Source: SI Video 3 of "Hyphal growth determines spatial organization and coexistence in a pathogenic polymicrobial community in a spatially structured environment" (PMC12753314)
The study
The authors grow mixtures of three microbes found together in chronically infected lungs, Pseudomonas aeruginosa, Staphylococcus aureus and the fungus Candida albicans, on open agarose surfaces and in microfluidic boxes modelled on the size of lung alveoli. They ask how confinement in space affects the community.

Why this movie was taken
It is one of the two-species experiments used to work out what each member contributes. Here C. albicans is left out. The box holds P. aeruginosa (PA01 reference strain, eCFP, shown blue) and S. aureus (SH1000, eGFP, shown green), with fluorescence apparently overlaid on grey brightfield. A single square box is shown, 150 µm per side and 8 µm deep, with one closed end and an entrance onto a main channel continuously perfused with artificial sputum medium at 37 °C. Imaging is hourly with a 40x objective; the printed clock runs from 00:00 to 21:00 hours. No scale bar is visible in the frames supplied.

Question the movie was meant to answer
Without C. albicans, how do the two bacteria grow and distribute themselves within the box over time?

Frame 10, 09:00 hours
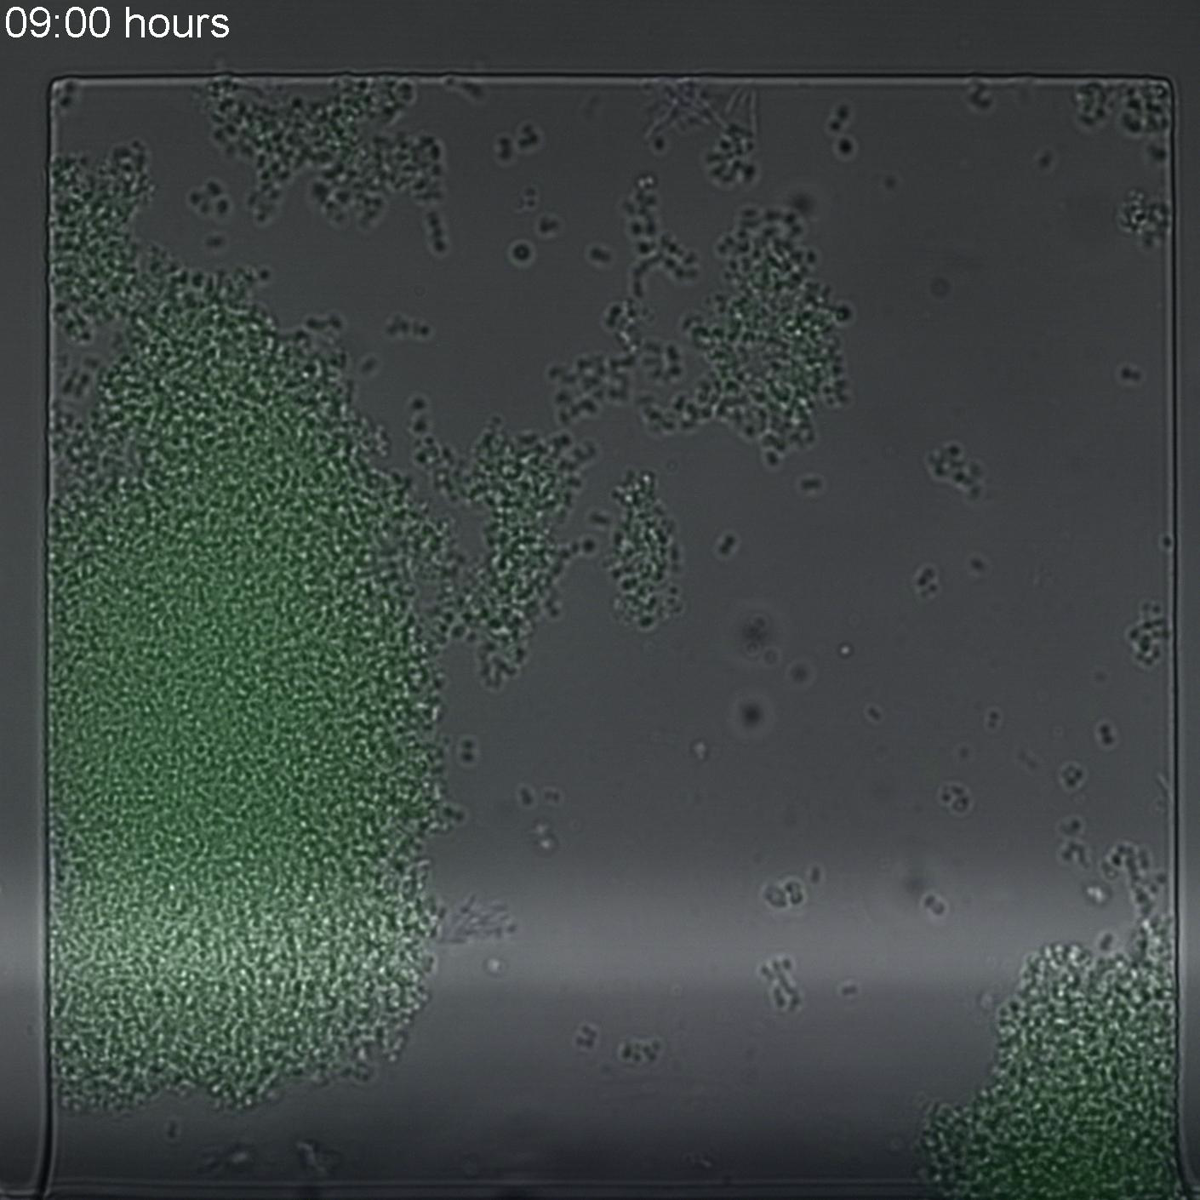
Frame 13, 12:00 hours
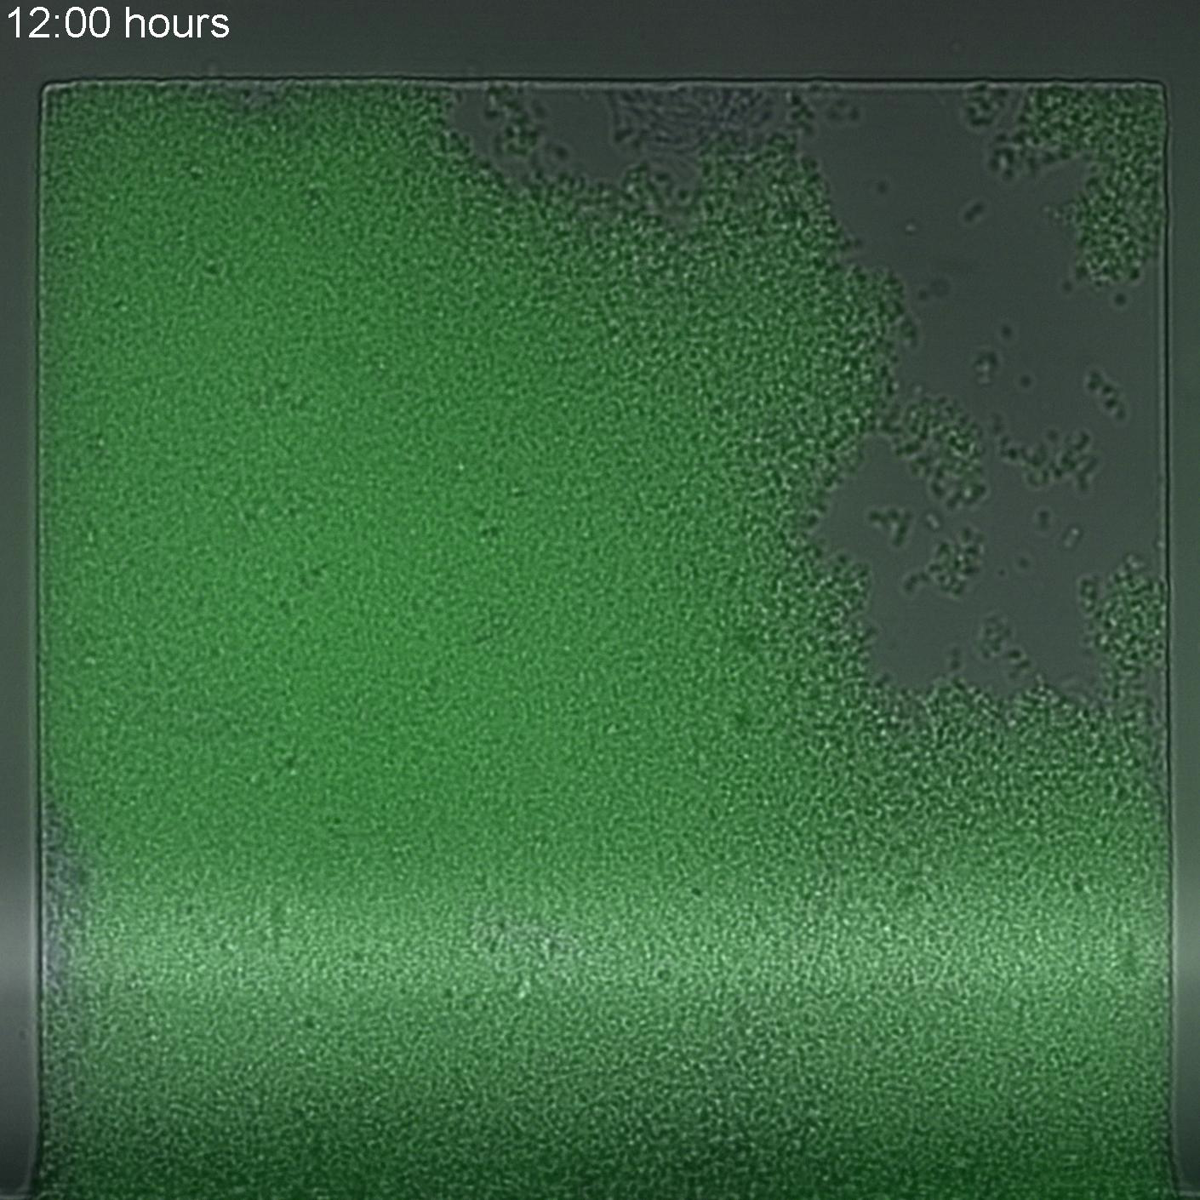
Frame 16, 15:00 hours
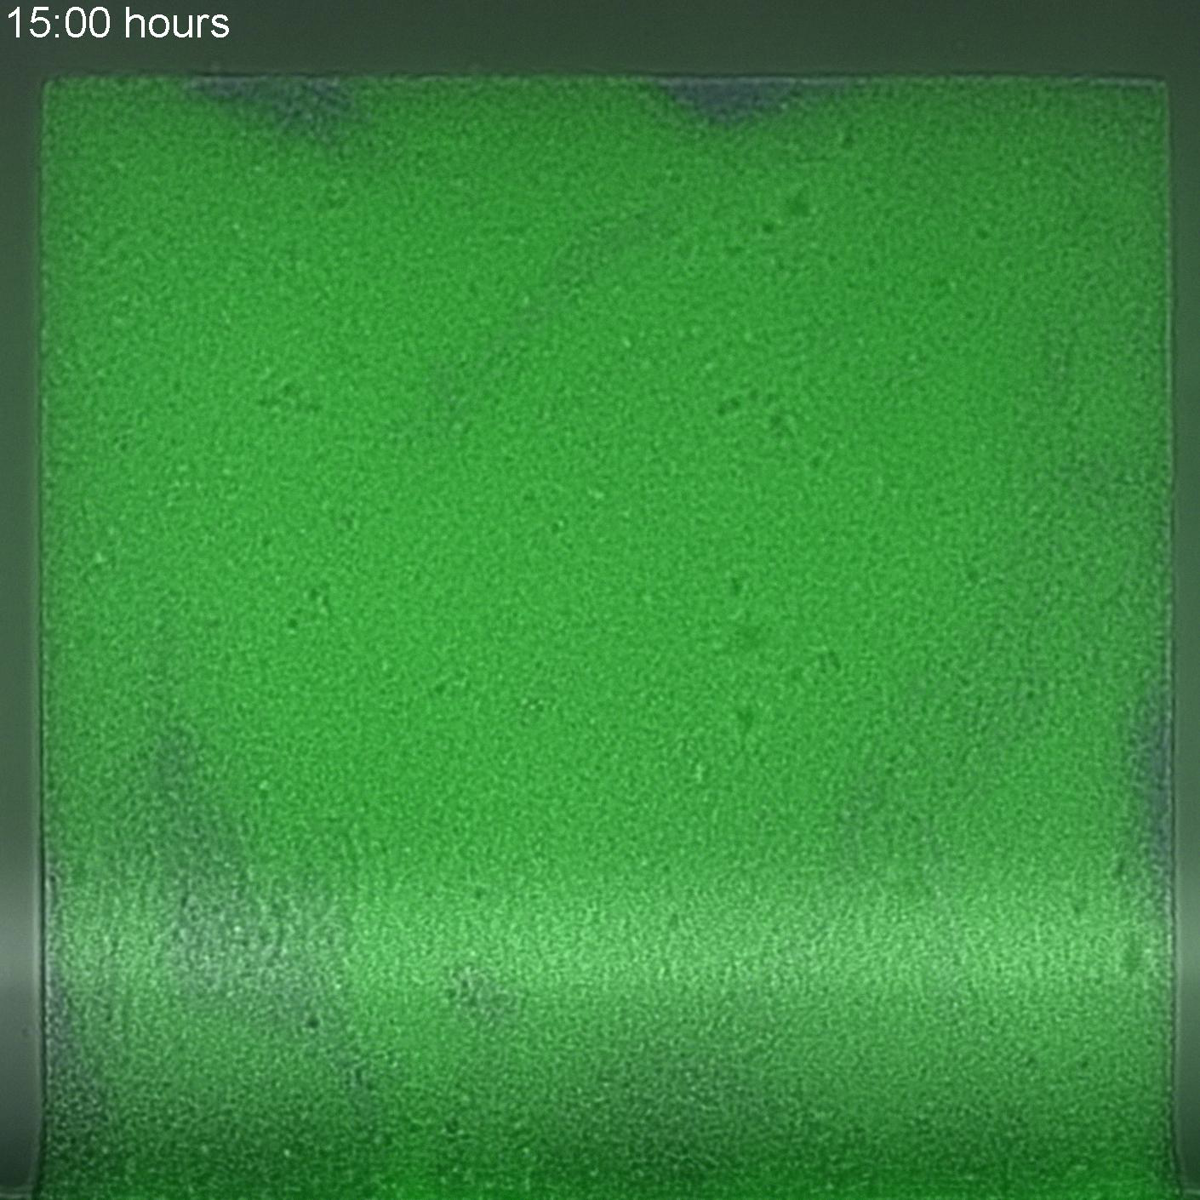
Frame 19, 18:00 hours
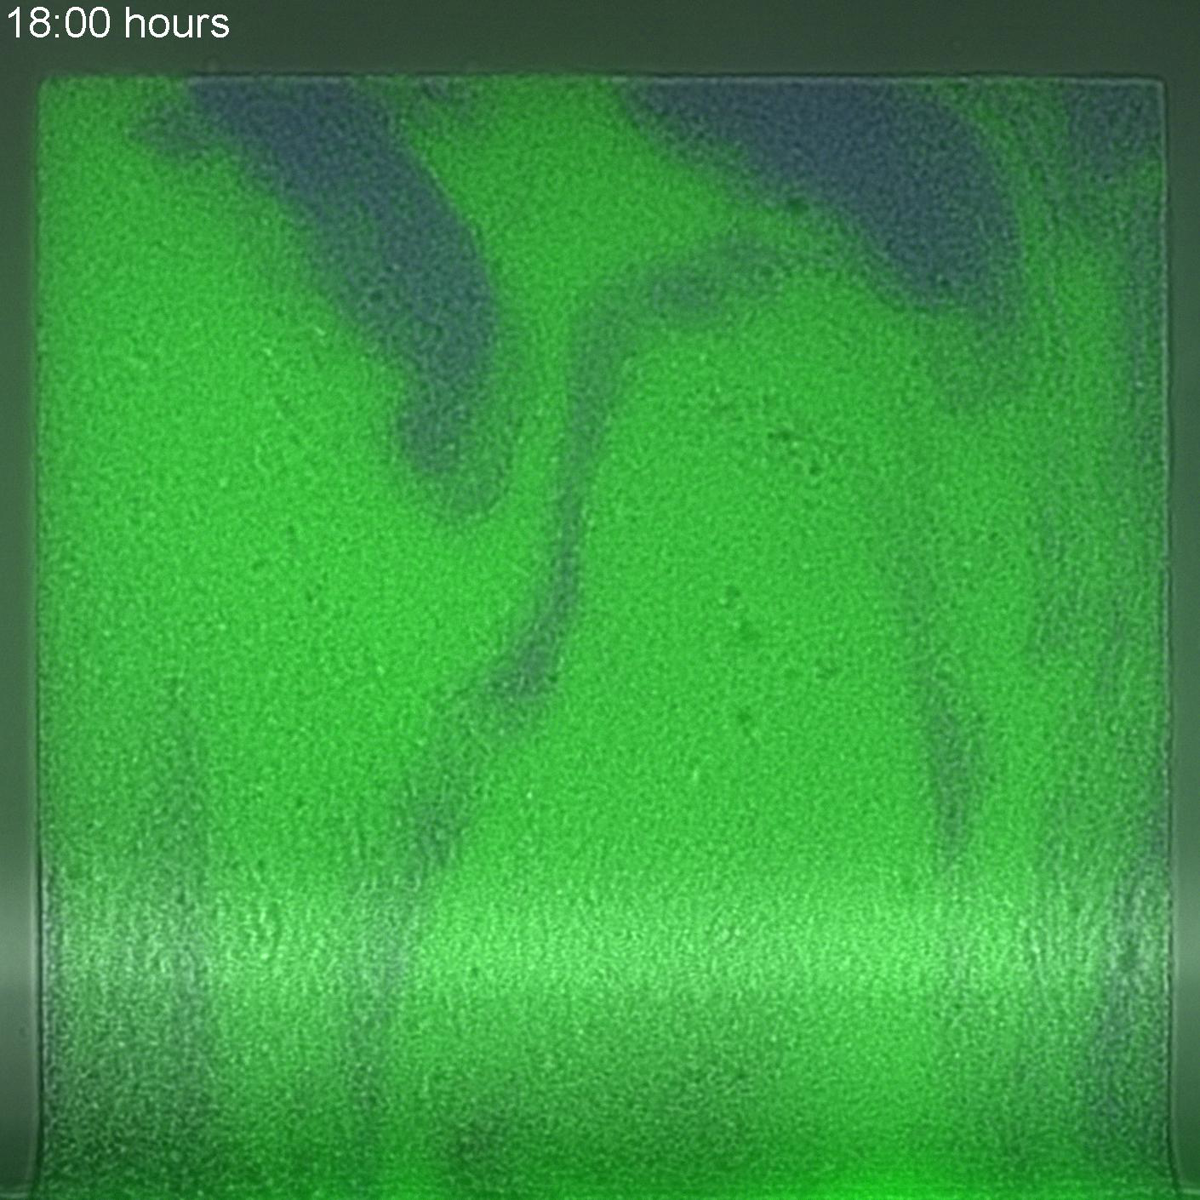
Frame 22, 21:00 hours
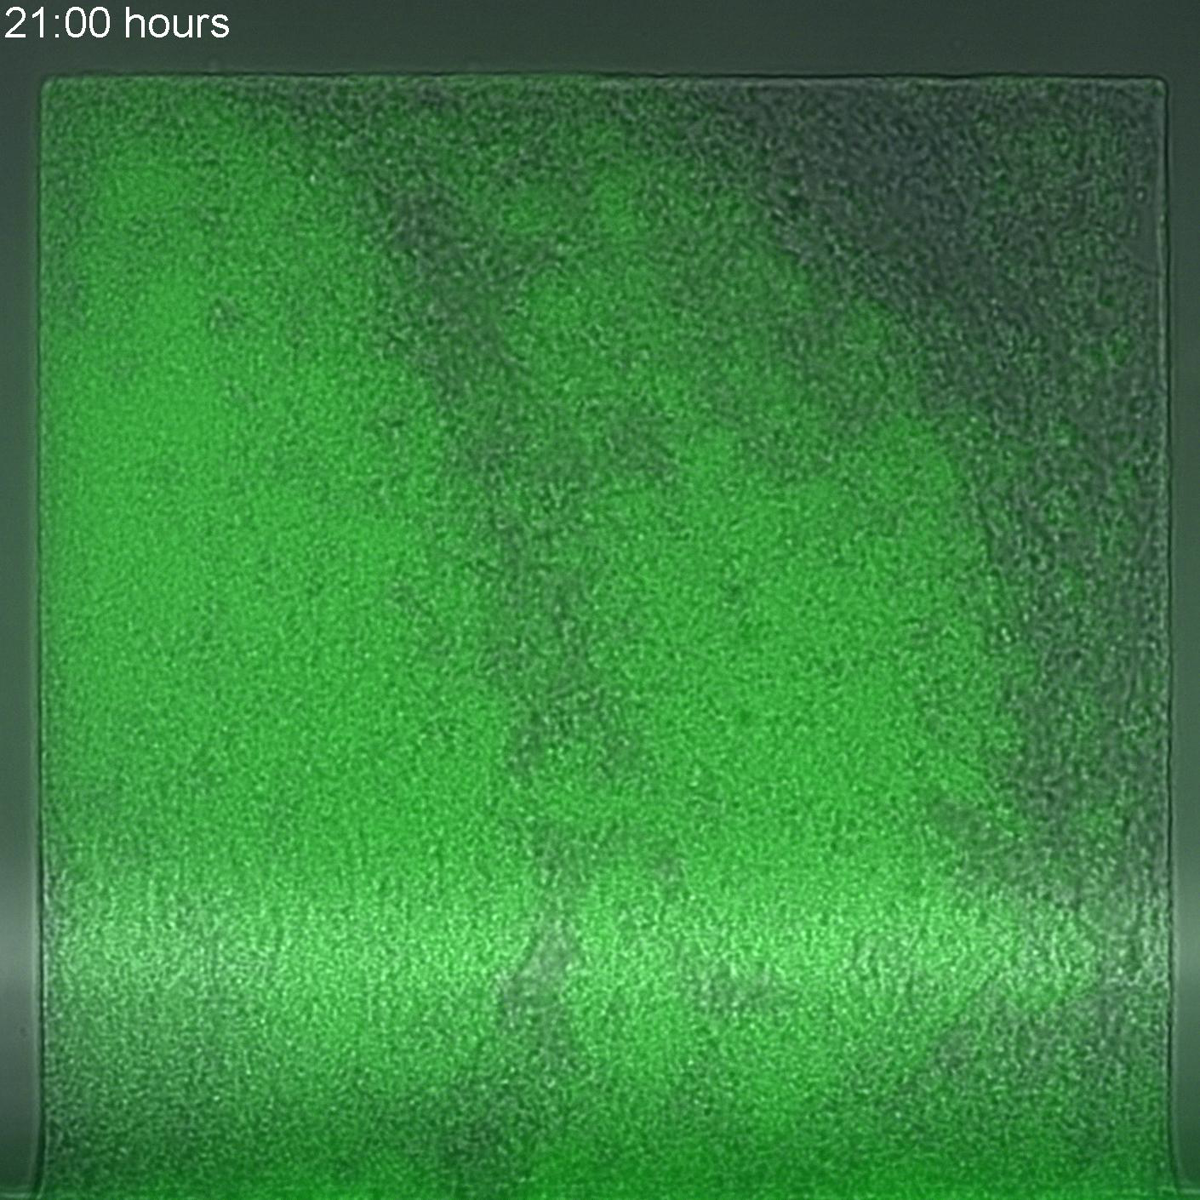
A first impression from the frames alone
Within one hour the cocci enter P. aeruginosa domains that had held almost none, and the layered community unjams. Seen: at 19:00 the P. aeruginosa tongues have smooth borders and very little eGFP inside. At 20:00 the same regions are speckled with eGFP cocci, eCFP is much weaker, and single cells stand out across the box. Established: if this is ordinary widefield imaging, as it appears, cocci above or below the tongues would have glowed through an 8 µm layer. Inference: the cocci were not simply uncovered. They moved in sideways, or settled into space left by departing or lysing rods. S. aureus cannot crawl, and division is too slow, so the packed layer probably lost its solidity. Possible triggers are mass P. aeruginosa dispersal or twitching, lysis, or a pressure pulse or bubble in the channel. The notes describe the remixing, but the low eGFP at 19:00 narrows the cause. A sudden biological switch from jammed to loose would be notable.

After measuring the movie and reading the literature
Rod-bacteria signal suddenly vanishes; cocci mostly stay
In two boxes late in their runs, most of the P. aeruginosa signal disappeared between two hourly pictures and the packed layer turned grainy, while S. aureus signal rose in only part of the vacated territory; the cause is untested, and the authors warn that boxes of this age are disturbed by biofilm in the feeding channel.

The tests that would settle the cause (neighbouring boxes, the channel, z-stacks, a death stain) could not be run. What follows shows an event, not a mechanism.

At 19:00 the box is a packed mosaic of green S. aureus cut by smooth blue P. aeruginosa tongues spreading from the closed wall. One hour later the blue and the sharp borders are largely gone and brightfield has turned coarse. Blue signal, growing until then, drops from 8.0 to 1.4 and 0.2. Grain rises by half in one step and stays. It nearly spares the left S. aureus core, so a focus slip alone is unlikely, though not excluded.

The headline that cocci enter P. aeruginosa territory is only partly right. Over the whole former P. aeruginosa area green is unchanged (44 to 45), at several thresholds. It rises in one of two domains (42 to 61) and falls in the larger one (39 to 34). Much apparent speckle is grey texture. Seen: P. aeruginosa signal lost, layer coarsened, coccus signal locally higher. Inferred: loosening. Untested: whether rods left, lysed or went dark.

The event recurs in 1 of 5 other movies. In SI Video 8 the blue column collapses between 21:00 and 22:00, grain more than doubles, and green rises in half its area against 2% in the hour before. The apparent Candida influx there is unreliable, since that colour is segmented from brightfield. The mexT movie shows only a local, reversible grainy patch. None of three movies with hyphae shows a step, but two end early.

The paper does not describe the event in the passages read. Figs 4A and 5C, and the greyscale versions of Fig. 4, stop at t18; the averaged blue kymograph shows no collapse to 20 hours. But the authors stop at 20 hours because channel biomass then affects boxes, and SI Fig. 3 shows it being peeled off with box contents. Timing matches, so a late flow disturbance is my best guess at about 50%. Against it, SI Fig. 3 removes whole blocks, whereas here S. aureus mostly stays, and no peel-off is visible. Dispersal of P. aeruginosa, known within tens of minutes in single-species biofilms, explains the selectivity better and may combine with it. Pilus-driven loosening of S. aureus is also known.

So: a real late event, seen in two boxes, partly misdescribed, within or beyond a window the authors flag as unreliable. Minute-scale imaging including the channel would settle it.

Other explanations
1) Active P. aeruginosa dispersal, possibly when perfusion fails (about 27%). For: selective blue loss in 2 of 2 events, low-texture grey patches in the Video 8 column, known starvation-induced and void-forming dispersal. Against or missing: no tracks, marker or outflow; S. aureus areas also become grainier. May combine with the leading explanation.
2) P. aeruginosa lysis, or eCFP loss with rods still there (about 13%). For: blue goes while the larger domain gains no green; explosive lysis is known in a subpopulation. Against: packing texture and borders also change; synchronous mass lysis is unshown.
3) Focus or optical-plane change (about 10%). For: single FOVs are shown from one bottom offset; wall profiles differ slightly. Against: patchy change, S. aureus core nearly unchanged, domain shapes altered, persists. Not run: z-stacks.
4) Spontaneous unjamming driven by coccus entry: disfavoured, since net green in the domains barely changes here; but green rises in half of the Video 8 column.

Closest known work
PMC12753314 (source, opened): same device and time window, loss of box contents by flow; differs in whole-block removal instead of blue-selective loss.
PMC13584717 (opened; nearest biological match): induced P. aeruginosa dispersion within about 20-25 min, native dispersion with central voids; monospecies, unconfined.
PMC11389416 (opened): P. aeruginosa invades and loosens S. aureus colonies with type IV pili, also in sputum medium; rods enter cocci, not a one-hour rod loss.
PMC3419228 (abstract only): starvation causes massive PAO1 dispersal.
PMC4834629 (abstract only): explosive lysis of a subpopulation.
Left as new: selective, abrupt loss of P. aeruginosa signal from packed mixed-species boxes, n = 2.

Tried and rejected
Rejected: saturation, lamp change, simple bleaching (shapes and grain change too), uniform coccus entry, whole-field focus jump as sole cause. Withdrawn: Candida redistribution in Video 8 as flow evidence. Could not be run: velocity tracking (hourly frames), coccus counts (compressed chroma), neighbouring boxes, channel view, z-stacks, dead-cell stain. Searches on jamming, side-chamber sloughing and trap expulsion found nothing closer.

